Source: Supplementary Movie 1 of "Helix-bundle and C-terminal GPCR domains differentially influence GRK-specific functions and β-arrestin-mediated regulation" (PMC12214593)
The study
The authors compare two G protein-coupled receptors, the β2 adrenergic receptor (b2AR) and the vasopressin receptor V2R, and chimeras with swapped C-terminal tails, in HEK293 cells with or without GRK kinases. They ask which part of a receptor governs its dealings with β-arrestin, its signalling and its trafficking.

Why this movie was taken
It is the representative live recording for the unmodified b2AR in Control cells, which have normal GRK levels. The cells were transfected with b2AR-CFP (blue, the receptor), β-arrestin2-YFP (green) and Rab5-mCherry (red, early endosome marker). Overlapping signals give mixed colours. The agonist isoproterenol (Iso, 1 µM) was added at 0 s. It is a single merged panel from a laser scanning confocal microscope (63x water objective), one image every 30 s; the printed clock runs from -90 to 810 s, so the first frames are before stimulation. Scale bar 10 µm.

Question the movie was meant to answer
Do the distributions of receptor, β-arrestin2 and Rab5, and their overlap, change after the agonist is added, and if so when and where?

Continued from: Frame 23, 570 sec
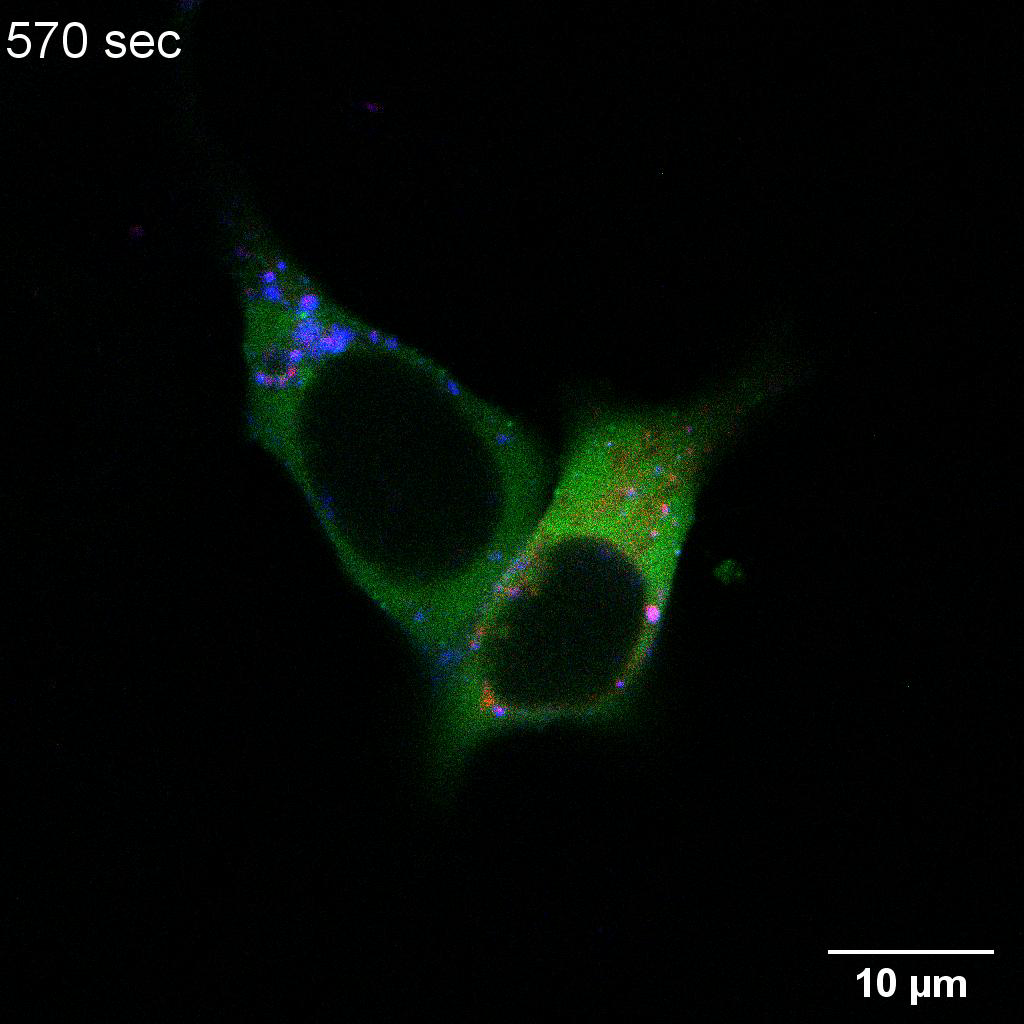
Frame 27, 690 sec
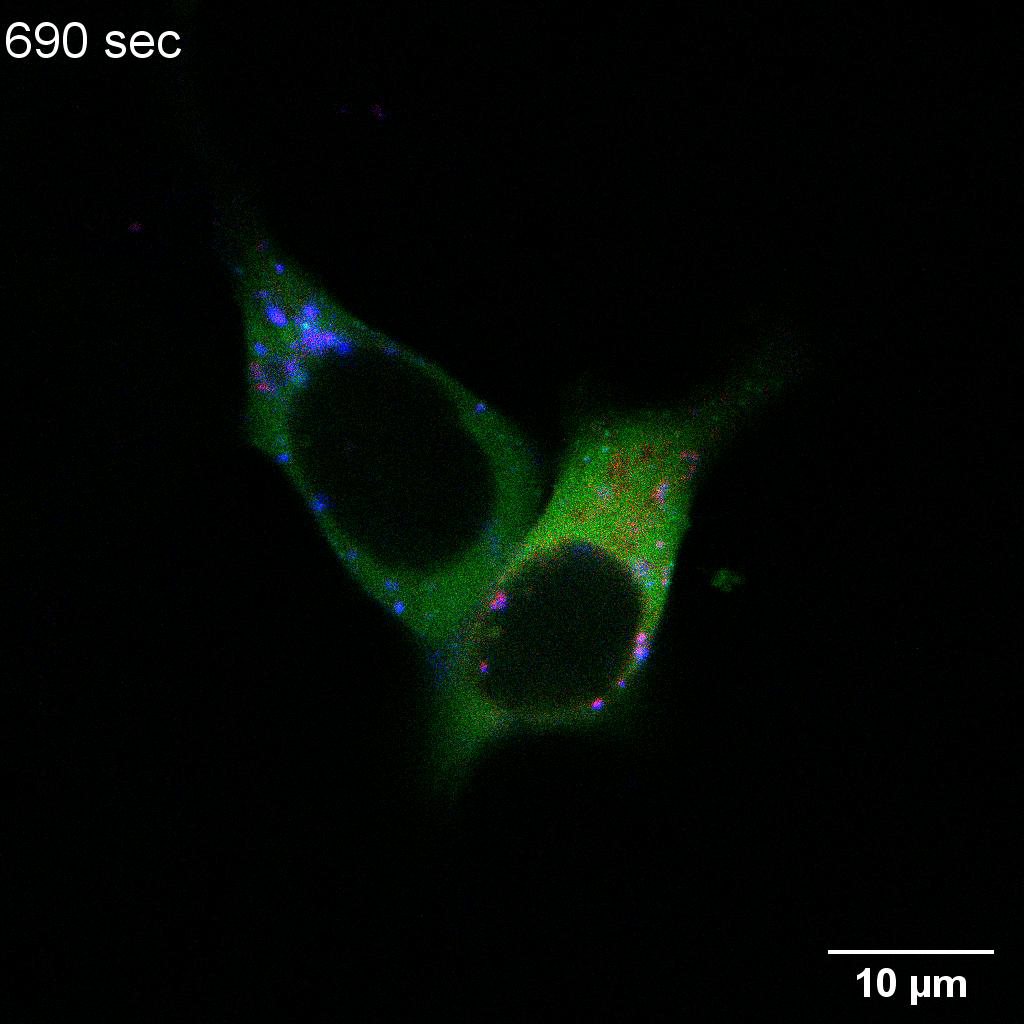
The endosomal phase holds at a plateau: b2AR stays in compartments that keep remodelling without a clear further gain. In the first cell, the perinuclear cluster loosens into separate round bodies by 600–630 s, then draws back into an irregular mass by 690 s, while the ring-like compartment's receptor-rich arc breaks into patches with Rab5. In the second cell, a bright b2AR/Rab5 endosome beside the nucleus persists through 660 s and then appears as two touching bodies. That could be fission, or separation of docked endosomes.

β-arrestin2 remains mostly cytosolic, with only sparse edge puncta. Receptor signal now overlaps its perinuclear spot in the first cell at 660–690 s, as b2AR bodies crowd onto that site. Because the spot was there before agonist and usually stands apart from receptor, this probably reflects endosomes packed against the centrosome rather than arrestin binding to endosomal b2AR. Discrete b2AR spots without obvious Rab5 continue to line the thin cytoplasm around this cell's nucleus. They could be incoming vesicles, recycling carriers or other endosomes; b2AR is known to recycle efficiently, but this movie does not show their direction.

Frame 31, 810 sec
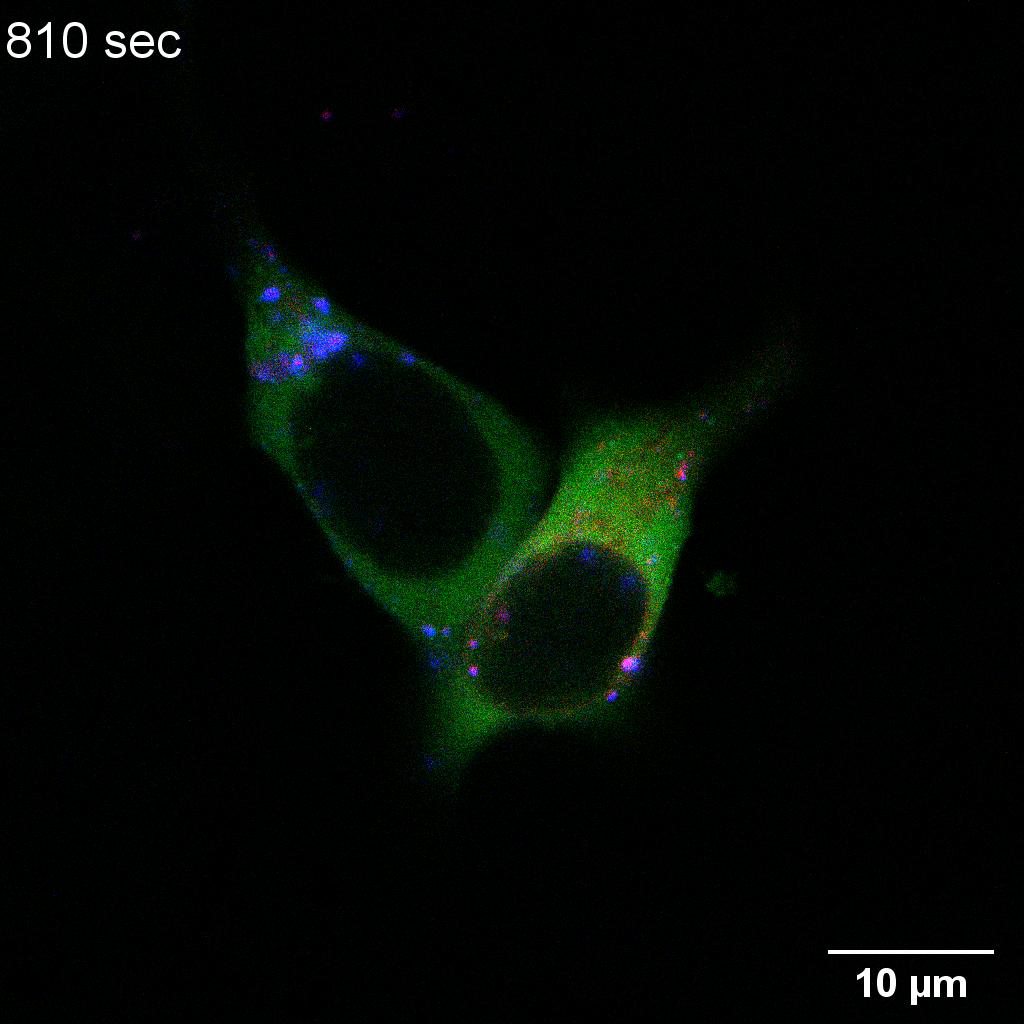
The receptor stays in endosomes to the end of the recording, without β-arrestin2 building up there. The presumed centrosomal β-arrestin2 spot in the first cell is bright at 720 s, weakens through 750–780 s and is barely distinguishable at 810 s, while the b2AR around it condenses into a compact mass. It faded similarly when the plane shifted at 30 s and later returned, so leaving focus is a likelier explanation than arrestin release. The ring-like compartment keeps a b2AR rim with patchy Rab5 to 780 s and looks like a flattened band beside that mass at 810 s. Its interior still holds less β-arrestin2 than the cytosol, so it has probably been deformed or sectioned differently rather than filled.

In the second cell, the two touching bodies become one b2AR/Rab5 endosome by 720 s and remain so, which favours brief separation of docked endosomes over lasting fission. b2AR spots along the first cell's outer edge thin out as a few collect near the cell contact; their destination is unresolved. Edge b2AR is down to less than 40% of its 30 s level, more than the overall fading of its label explains, and edge arrestin puncta are scarce. Surface recruitment was brief, whereas endosomal b2AR outlasts it.

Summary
Isoproterenol activates b2AR at the cell surface. From other work, GRKs phosphorylate the active receptor, β-arrestin2 binds it, and the complex gathers in clathrin-coated pits; these steps and cAMP signalling are not labelled here. Before agonist and at 30 s, b2AR lines the plasma membrane and β-arrestin2 is mostly cytosolic, apart from a perinuclear patch and, at rest, a sharp spot in the first cell; some endosomes already contain b2AR and Rab5. From about 60–150 s, β-arrestin2 and b2AR form shared puncta along the edges of both cells, staying frequent to 210 s and falling by nearly half at 240 s. By 330 s edge b2AR is at about half its 30 s level, and receptor gathers in internal bodies, many with Rab5. This accumulation consolidates by 450 s and largely plateaus by 570 s. Until 810 s, the compartments regroup, probably by docking, fusion and fission. β-arrestin2 remains mostly cytosolic throughout and does not generally build up on them, as expected for a receptor that binds arrestin only briefly.

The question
Yes, but the overlaps change differently. b2AR/β-arrestin2 overlap appears at the plasma membrane by 60–150 s, is highest at about 90–210 s, is sparse by 330–450 s and scarce at 810 s. b2AR/Rab5 overlap rises inside the cells from about 210 s and persists to the end. From 150 to 570 s, receptor beside the first cell's nucleus rises about 1.8-fold while Rab5 there barely changes, so this is receptor gain rather than endosomes moving into focus. β-arrestin2/Rab5 overlap shows no general increase. Rab5 endosomes move and regroup; the drop in Rab5 signal around 30 s coincides with a focal shift seen in all markers.

The movie answers clearly when and where receptor and arrestin redistribute, but only partly how much receptor reaches early endosomes, because some were loaded beforehand and one plane is imaged. It cannot show GRK dependence or the tail's role.

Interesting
A sharp β-arrestin2 spot beside the first cell's nucleus is present before agonist, out of view from 30 to about 180 s after the focal shift, then persistent until it fades at 750–810 s. Receptor bodies usually surround rather than coat it. Similar resting spots, sometimes paired, appear in the same study's recordings of other receptors, and tagged β-arrestin2 is known to mark the centrosome (PMC2579577). It is therefore probably the centrosome, not arrestin on endosomal b2AR; confidence is moderate to high, and a pericentrin or centrin marker would settle it.

The first cell's ring-like b2AR compartment, about 2 µm wide, excludes β-arrestin2 from its interior even before agonist and carries changing Rab5 patches, with a small arrestin patch on its rim both at rest and until about 300 s. It may be an enlarged endosome or macropinosome with distinct membrane domains. Its existence is fairly certain, its identity is not. Fluid-phase dextran, EEA1 labelling and lower Rab5 expression would help.

The b2AR-coated protrusions above the second cell lose nearly all receptor between 60 and 330 s, while sheets and an occasional spike marked by β-arrestin2, probably cytosolic, remain there. Receptor loss together with a change from spikes to ruffles fits better than retraction or a focus shift, with moderate confidence. Whether agonist causes the change in shape is unknown. A separate membrane marker, vehicle controls and forskolin, which raises cAMP without the receptor, would test this.

